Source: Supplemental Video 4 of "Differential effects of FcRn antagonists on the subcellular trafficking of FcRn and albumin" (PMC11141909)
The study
FcRn is a receptor that binds IgG and albumin in acidic endosomes and returns them to the outside of the cell. The authors compare drugs that block IgG binding to FcRn, either full-length antibodies against FcRn or an engineered Fc fragment, and ask how each affects the receptor and albumin handling in cells.

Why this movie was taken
It is one of five matching live recordings (medium only, a wild-type Fc control and three antagonists). Here the cells receive HL161BK, a full-length human IgG1 antibody against FcRn (batoclimab analog), at 500 nM according to the figure legend, added immediately before imaging (time 0). The cells are human HEK293 stably expressing human FcRn fused to GFP, together with β2-microglobulin. Green is FcRn-GFP, the only channel; no organelle marker is shown. Single panel; each frame is a maximum intensity projection of a spinning-disk confocal stack (40× objective, 0.57 µm steps). One frame every 20 min, with a printed clock from 0 to 940 min. No scale bar in the frames.

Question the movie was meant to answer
What happens, if anything, to the amount and distribution of FcRn-GFP signal over about 16 h with this antibody?

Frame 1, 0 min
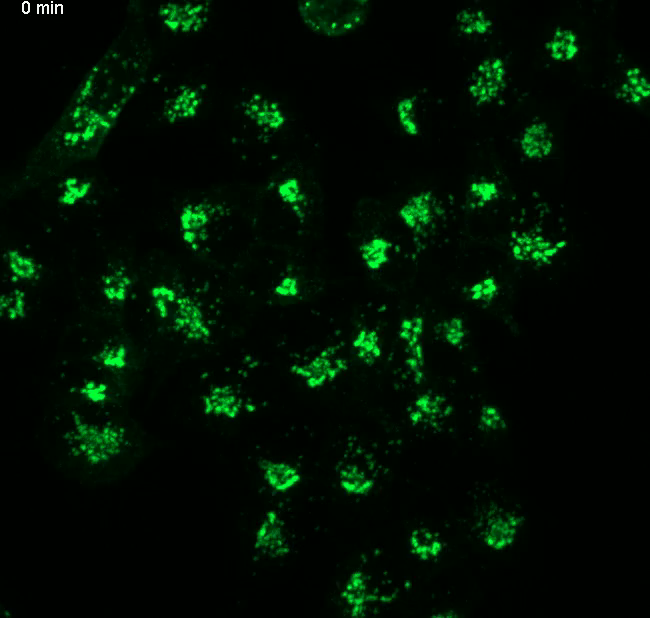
These HEK293 cells carry human FcRn-GFP with β2-microglobulin, the light chain FcRn needs to fold and leave the ER. FcRn normally cycles between endosomes and the cell surface. It binds IgG and albumin at separate sites in acidic endosomes, carries them away from lysosomal degradation and releases them at the neutral pH outside. The receptor itself survives many such rounds. HL161BK, unlike ordinary IgG, is known to bind FcRn through its Fab arms at neutral as well as acidic pH, so it can stay attached throughout the cycle. Having two arms, it could also crosslink receptors, and crosslinking sends many other recycling receptors to lysosomes. The movie tests whether FcRn is retained, moved or lost.

At time 0 the antibody has barely had time to act, so this is essentially the baseline. Most cells hold FcRn in a dense cluster of vesicles, probably endosomes gathered beside the nucleus, with fewer puncta scattered outward. Plasma membrane outlines are hardly visible, so most receptor is intracellular. Cells vary: some clusters are compact, others loose, and one elongated cell and one rounded cell also show a diffuse haze, perhaps ER or surface receptor. Without an organelle marker, compartment identity remains inferred.

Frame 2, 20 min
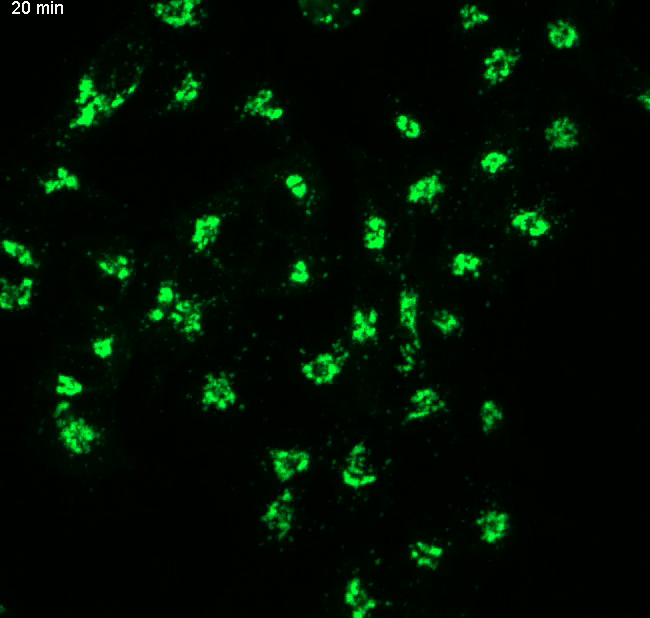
Within 20 minutes FcRn gathers inward. In many cells the separate vesicles give way to a tighter cluster of larger, brighter bodies beside the presumed nucleus, and the share of signal outside the clusters falls from about 21% to 15%. The elongated cell shows this best: its scattered vesicles have condensed into a few thick masses and its diffuse haze has nearly gone. In the rounded cell the haze also fades, while the small puncta under its rim give way to fewer, larger bodies. A few cells still have loose clusters of fine puncta.

The speed fits redistribution of existing receptor, since endosomes can move along microtubules and fuse within minutes. HL161BK probably binds FcRn at the surface, enters with it and crosslinks it, so that less receptor leaves by recycling tubules and vesicles. The lost haze could then be surface receptor being taken in, though a focus shift could also dim it. Handling explains the gathering poorly, because in the medium-only and wild-type Fc recordings FcRn spreads outward over the same 20 minutes. Total signal is within about 5% of the start, so there is no clear FcRn loss yet.

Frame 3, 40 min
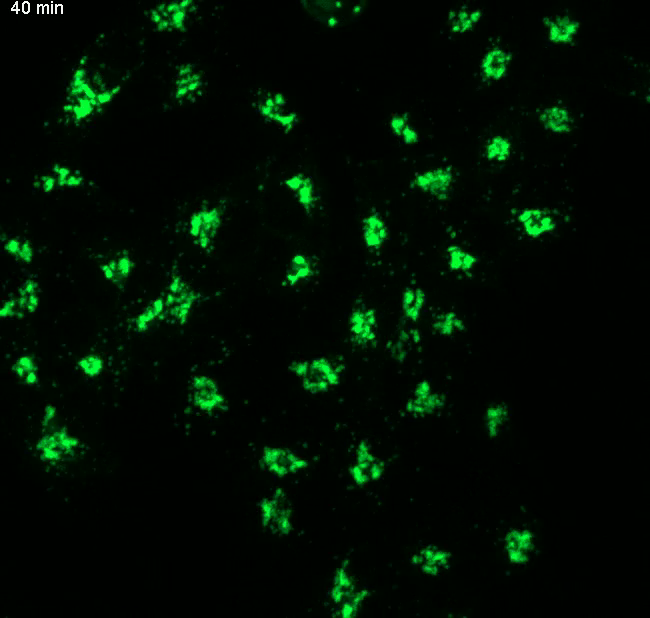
FcRn stays concentrated in the clusters beside the presumed nuclei, but the inward gathering has not gone further. The clusters keep remodelling: two neighbouring compact bodies now form one elongated mass, the elongated cell has drawn its side arm closer to the main mass, and several clusters have opened into rings or looser groups. In the rounded cell most FcRn bodies have given way to two or three large ones, probably by fusion or clumping. Fine puncta are again visible around some clusters, so at least some FcRn still occupies small peripheral carriers, although their direction of travel cannot be read at 20-minute spacing.

The gathering therefore looks like a quick shift to a new distribution, not a steady collapse. Antibody-bound receptor may have reached a new balance between entry, recycling and sorting toward lysosomes. It is unlikely to be a handling response, since FcRn stays spread out in the untreated and wild-type Fc cells at this time. Total signal is within about a tenth of the start, too small a change to call a loss while the brightest clusters are saturated.

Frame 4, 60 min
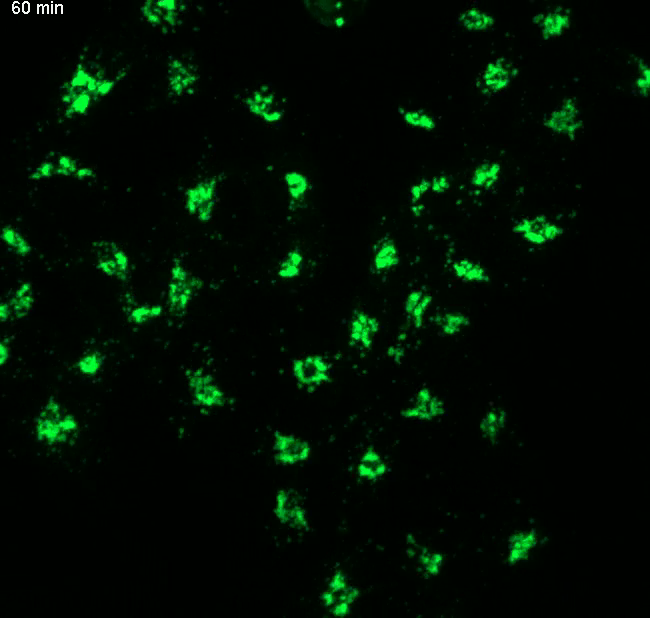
FcRn stays in the clusters beside the presumed nuclei, but its total amount has begun to fall. After one hour of HL161BK the summed signal is about 87% of the start, and it has dropped even though saturation in the brightest clusters should hide part of any loss. Over the same hour the wild-type Fc recording holds steady and the medium-only one loses about 6%, so bleaching explains only part of it. A fall this early would fit antibody-bound receptor being diverted to lysosomes after the first rounds of endocytosis, but no lysosomal delivery is visible here.

Individual clusters keep changing shape in both directions. A two-lobed cluster has become one elongated body, while a dense cluster in another cell has broken into a few smaller groups along an arc. That cell's endosomes may be spreading around the nucleus or, less certainly, scattering before mitosis. In some cells FcRn now forms a clearer ring with a small empty centre, probably endosomes packed around the centrosome, where microtubules converge. Fine puncta persist outside the clusters, so FcRn is not wholly confined to them. These shape changes look like ordinary endosome remodelling and cell movement.

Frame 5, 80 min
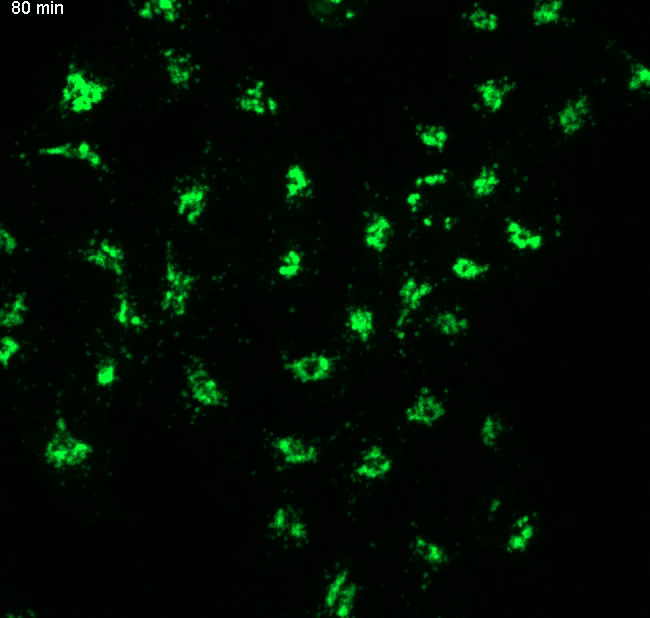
FcRn is being lost from the juxtanuclear clusters, whose summed signal at 80 minutes is about a fifth below the start. The clusters remain bright enough that this is easy to miss in any one cell, and several now look slightly looser and less intense. Antibody-bound receptor is probably leaving the cycle for lysosomes faster than synthesis replaces it, while most of it is still held in endosomes.

The clearest local change is in the cell whose cluster had broken into an arc. Its FcRn now sits in four or so separate groups around a dark, rounded area, probably the nucleus. That supports endosomes spreading around the nucleus; early mitotic scattering remains possible, but no division is visible. Because its neighbours keep single clusters, this is more likely that cell's own state than a shared response to HL161BK. Elsewhere, one cluster has opened into a ring, another ring has widened, and the elongated cell has drawn its side arm into one compact mass. The receptor-bearing endosomes are therefore still mobile, so any crosslinking has not frozen them in place.

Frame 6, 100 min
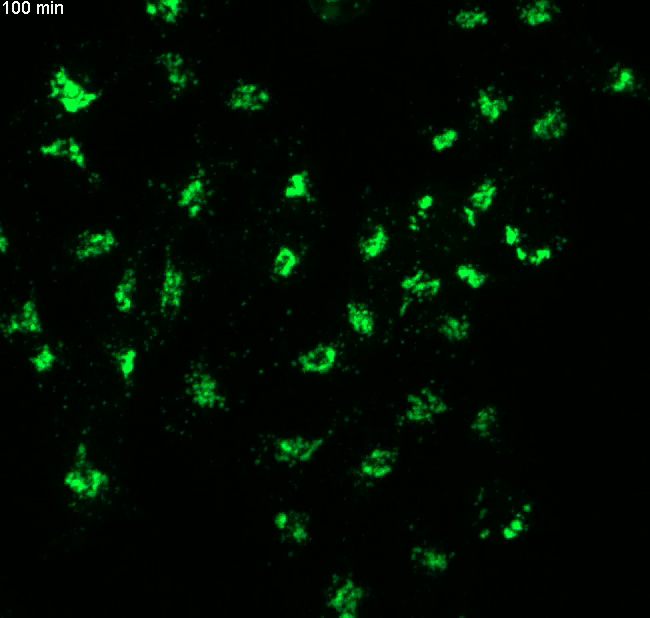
FcRn stays in juxtanuclear clusters in most cells while its total keeps falling, to about three quarters of the start. A few clusters have loosened into finer, dimmer puncta, but others remain dense or have tightened. Endosomes spreading and regrouping explain these differences between cells, yet they only move receptor around and cannot lower the summed signal, so removal is probably going on underneath.

The cell with the arc has changed again: its FcRn is now mainly one compact group with small satellites on one side of the dark area. A short group on the far side, close against a neighbour's cluster, may belong to either cell. Two other cells now place separate FcRn groups around a dark, rounded area. The earlier note read this as one cell's own state, but the arrangement recurs. Its different timing in each cell fits cell-cycle changes, perhaps vesicle scattering at mitotic entry and sharing between daughters, better than a synchronous response to HL161BK. Without a DNA marker, endosomes spreading around an interphase nucleus remain possible.

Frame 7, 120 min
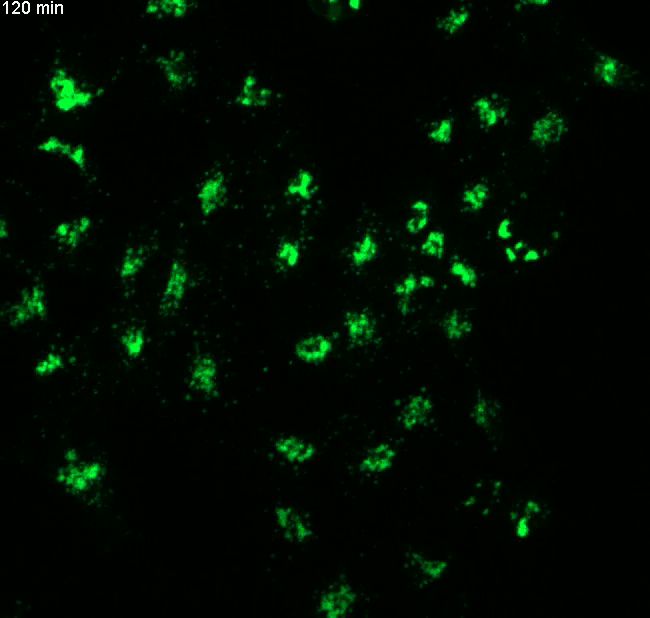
FcRn is still held in juxtanuclear clusters at two hours, but about a third of the total signal has gone. In matched recordings the medium-only cells have lost about a seventh by this time and the wild-type Fc cells less, so most of the loss here probably comes from HL161BK. Several clusters have loosened into finer, dimmer puncta or broken into smaller groups, but others stay dense and one ring has closed into a compact horseshoe. The fall is thus spread unevenly over cells that are also remodelling their endosomes.

The former arc cell's scattered FcRn has given way to two neighbouring clusters of similar size, and the short group beside its neighbour is no longer separate. This strengthens the idea that the cell divided and its endosomes regathered in two daughters, although migration of another cell is not excluded. Farther away, the groups around another dark area now form two sets, one much dimmer. If these are sisters, they may have inherited FcRn-bearing endosomes unequally, so a dim cell need not be one that degraded more receptor. A third cell still has separate groups.

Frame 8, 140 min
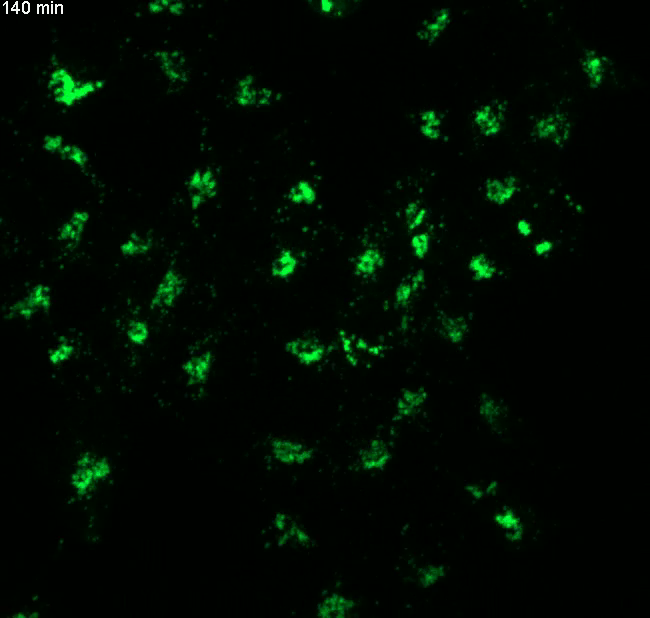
FcRn-bearing endosomes appear to be passing through a cell division. In the third cell with separate groups, the pieces around the dark area have been replaced by two compact, bright clusters of similar size lying close together. Endosomes scattered during mitosis probably regathered at the centrosome of each new daughter, although no DNA or membrane marker confirms this. Another cell has gone the opposite way: its dense cluster has broken into scattered fragments, perhaps at mitotic entry.

The dim set I suggested might be an unequal sister has drawn together into two small bars close beside the brighter cluster. That fits a daughter regathering a small share of the endosomes, though the two bars could also belong to a separate low-FcRn cell.

Across the field FcRn keeps disappearing, with about 60% of the starting signal left. Many juxtanuclear clusters are looser and dimmer, and fewer are saturated, while the newest presumed daughters are still bright. Division alone cannot account for this, because sharing receptor between daughters leaves the field's total unchanged.

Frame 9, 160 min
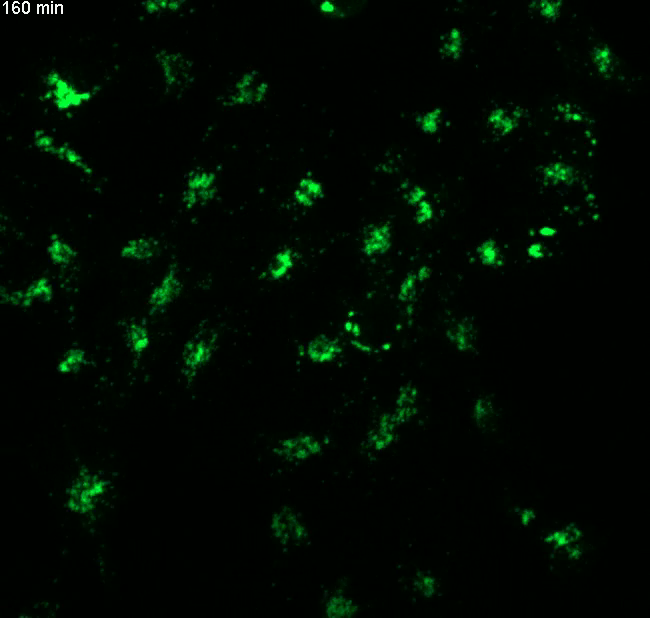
FcRn-bearing endosomes are dispersing in the cell that I suggested was entering mitosis. Its fragments have become a few compact bodies and a short arc around a wide, dark, rounded area. This fits endosomes pushed outward as the cell rounds up, although spreading around an interphase nucleus would look similar. The newest presumed daughters each keep a compact, bright cluster, so dividing cells still carry plenty of receptor under HL161BK.

The two bars of the dim presumed sister are now one small group beside its brighter neighbour, which keeps an unequal inheritance of endosomes plausible, though still unproven.

Near the newest daughters, one compact FcRn cluster is missing from its former place, while another cluster and scattered bright puncta lie farther out. Migration and fragmentation cannot be separated over 20 minutes. Over the whole field only about half the starting FcRn signal remains. Tracked clusters have mostly lost a third to a half, while a few, with saturated cores, have changed little, so the antibody's effect is general but uneven in what the movie can show.

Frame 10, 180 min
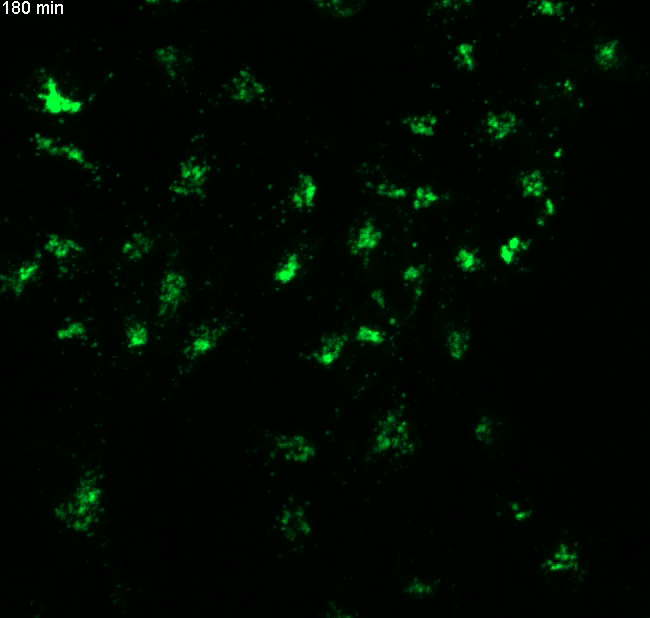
FcRn-bearing endosomes are regathering in the cell that I suggested was entering mitosis. Its fragments and arc have given way to one bright bar beside the former dark area. A smaller, dimmer wedge lies opposite, which could be a sister with little receptor or endosomes from a neighbour. Without a DNA marker, regrouping in an undivided cell is equally possible.

The newest presumed daughters now hold their clusters almost in contact. Sister centrosomes often move toward the shared bridge after division, drawing endosomes with them, but cell movement could do the same. Elsewhere, a neighbouring pair has separated, while two adjacent groups have merged into one loose field.

After three hours of HL161BK more than half of the FcRn signal has gone from the field. Clusters that neither split nor move much are also dimmer, so dispersal is not the cause. The medium-only cells have kept about four fifths of their signal by now and the wild-type Fc cells nearly all, so bleaching is a minor part. The elongated cell and the presumed daughters still look very bright, but their saturated clusters hide any loss.

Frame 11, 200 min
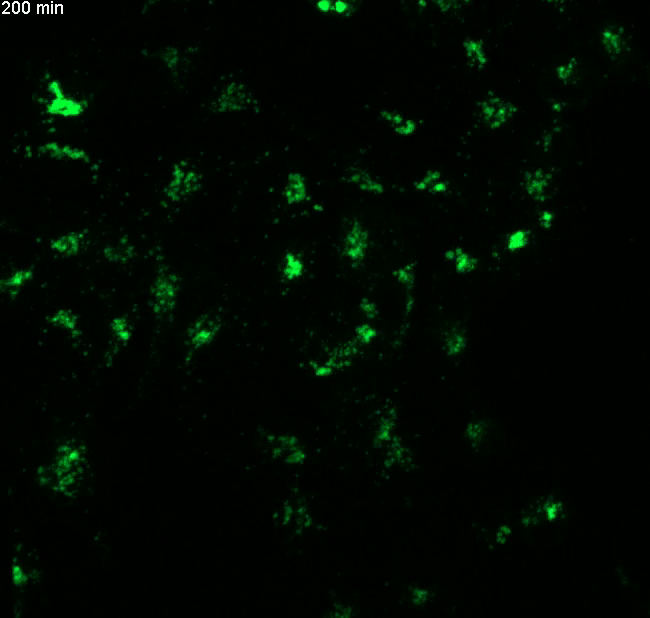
FcRn falls to about 40% of its starting signal after 200 minutes of HL161BK. Juxtanuclear clusters across the colony are dimmer, most of them plainly so, and only a few stay intense. The pace is steady, with no sudden step, as expected if each round of the endosomal cycle sends a fraction of antibody-bound receptor to lysosomes, although that delivery is not seen.

The newest presumed daughters, whose clusters were almost touching, now show one compact mass. They may meet beside a shared bridge, but this also revives the possibility of one cell with a two-lobed cluster. Nearby, the possible sister pair of bar and wedge has drawn closer, while the cluster beside it has opened into a trail of fine puncta. This continued regrouping argues against a general block of endosome movement.

The rounded cell cut by the upper edge now shows two large, bright bodies against faint haze. It has been round with a few such bodies since the start, far longer than a normal mitosis, so these are more likely clumped endosomes or lysosomes turning into view than two spindle poles.

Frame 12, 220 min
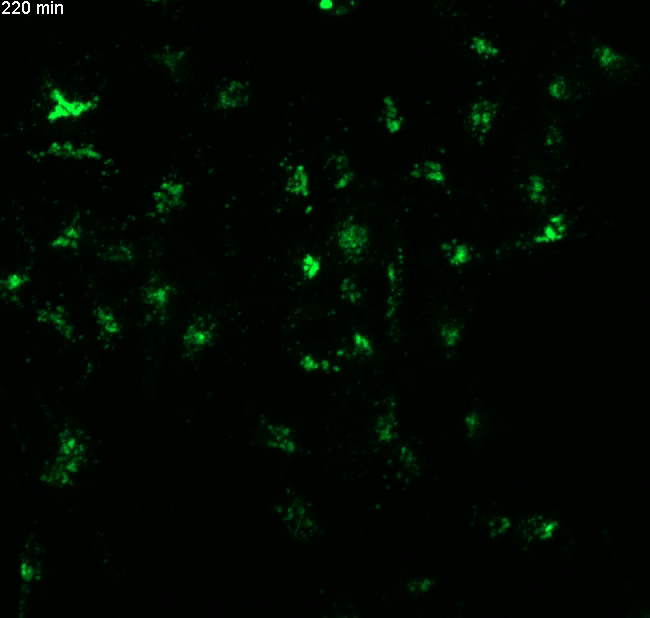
FcRn-bearing endosomes regroup quickly this interval while the receptor total slips further, to about 35% of the start. The bright compact cluster near the right side of the colony is gone from its former place. A lobed mass lies farther out, joined to the small neighbouring cluster, with a trail of puncta pointing back. The cell probably migrated, its endosomes stretching out behind it, although two cells may have come together.

In the centre, the trail of fine puncta has given way to a compact group, linked by a few bodies to the cluster next to it along a dark area, so many of those vesicles were probably drawn inward. A nearby elongated cluster has become a round, hazier field, perhaps because its cell is rounding up.

In the rounded cell at the upper edge, one of the two bright bodies remains and the other place holds a dim group. Such bodies come and go while the cell stays round, which fits clumped endosomes shifting in depth. Juxtanuclear clusters elsewhere are again dimmer. The elongated cell still looks intense under HL161BK, but its saturated core is shrinking.

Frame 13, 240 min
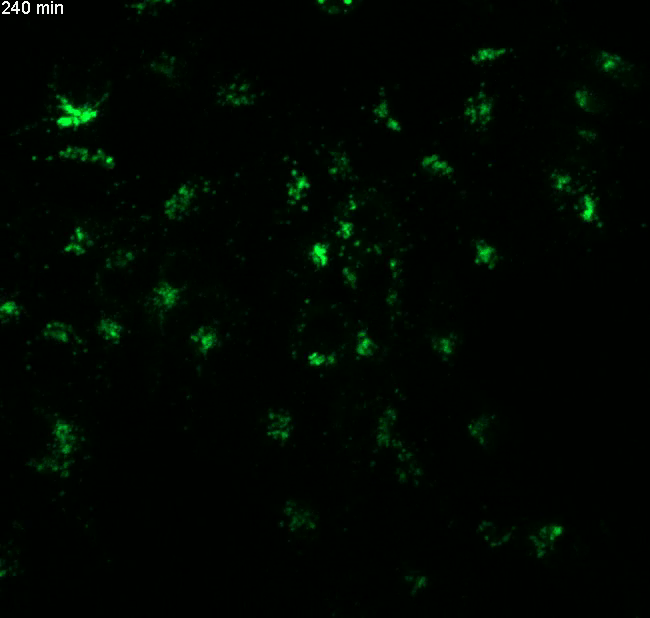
FcRn-bearing endosomes scatter in the central cell with the round, hazy field. In its place are a small compact group and loose bodies around a dark area, supporting my suggestion that this cell was rounding up for mitosis. Interphase dispersal is still possible, and the weaker cluster in this one cell need not mean degraded FcRn.

Several cells on the right shift outward, while others barely move, so this is migration rather than stage drift. The lobed FcRn mass advances with its smaller neighbour, now as separate clusters, and the trail behind is gone, probably drawn forward. The rounded cell at the upper edge again shows two bright bodies with dimmer ones between, part of its continuing reshuffling.

At four hours of HL161BK only about 30% of the starting FcRn signal is left in the field, while the medium-only recording keeps more than three quarters and the wild-type Fc one more than nine tenths. The loss is therefore probably the antibody's doing. A few clusters stay intense, mostly those that were saturated earlier and so had hidden signal to lose.

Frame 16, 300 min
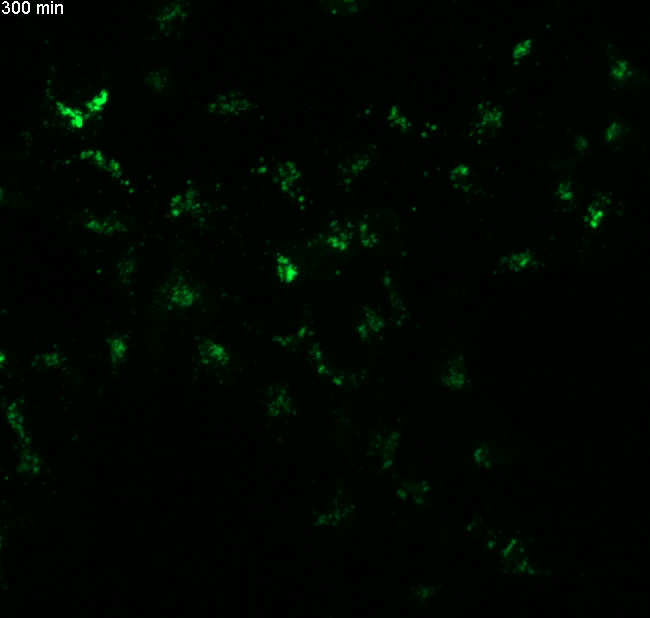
FcRn-GFP loss is now obvious across the colony, with about a fifth of the starting signal left at 300 minutes. Over this hour many juxtanuclear clusters grow dimmer, including some that stay compact and barely move, and fewer stray puncta surround them. HL161BK-bound FcRn is probably being diverted from recycling to lysosomes faster than synthesis replaces it. Bleaching cannot account for it, since the medium-only cells keep about three quarters of their signal under matching imaging, and the remaining vesicles are still sharp, which argues against lost focus. The elongated cell stays brightest, but its saturated core has halved this hour. Less FcRn would leave less receptor to rescue albumin too; batoclimab is reported to affect serum albumin more than other FcRn inhibitors do (PMC12527857), although albumin is not imaged here.

Endosomes still move freely. In the central cell they first stay scattered around the dark area, then regather into two neighbouring groups, consistent with mitotic exit, though no cleavage is visible. Just below, a compact cluster breaks into an arc of small bodies. The rounded edge cell gathers its bright bodies into one, then shows only a dim group.

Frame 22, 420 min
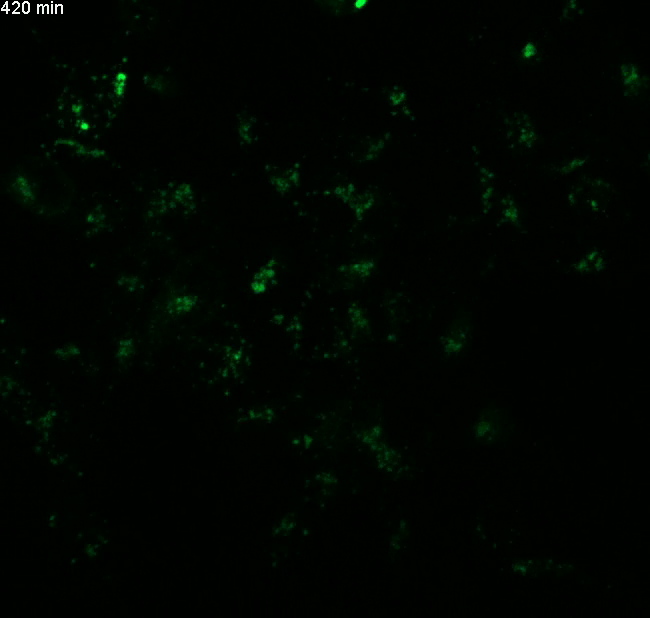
FcRn keeps falling but more slowly, from about a fifth of the starting signal to roughly a seventh at 420 minutes. Clusters that stay compact keep dimming, including the bright central one, which loosens and regroups yet ends weaker. HL161BK-bound receptor is probably still reaching lysosomes faster than synthesis replaces it, though the slowing suggests the two rates are drawing closer. Bleaching is a small part at most, since the medium-only cells do not lose further signal over these two hours. Lysosomal delivery is not visible.

The elongated cell, until now the brightest, gives way too. Its thick masses open into a ring around a dark, rounded area, then break into scattered puncta with only a few bright bodies left. Most of this takes over an hour, so endosomes may be spreading around an interphase nucleus, though mitotic entry remains possible. Dispersal accounts for some of its fading, so this cell is weak evidence for degradation.

In the lower colony, FcRn puncta form a faint ring around a rounded area, then become two groups that move apart, possibly a division. Dividing cells share out existing receptor, which lowers FcRn per cell but not the field's total.

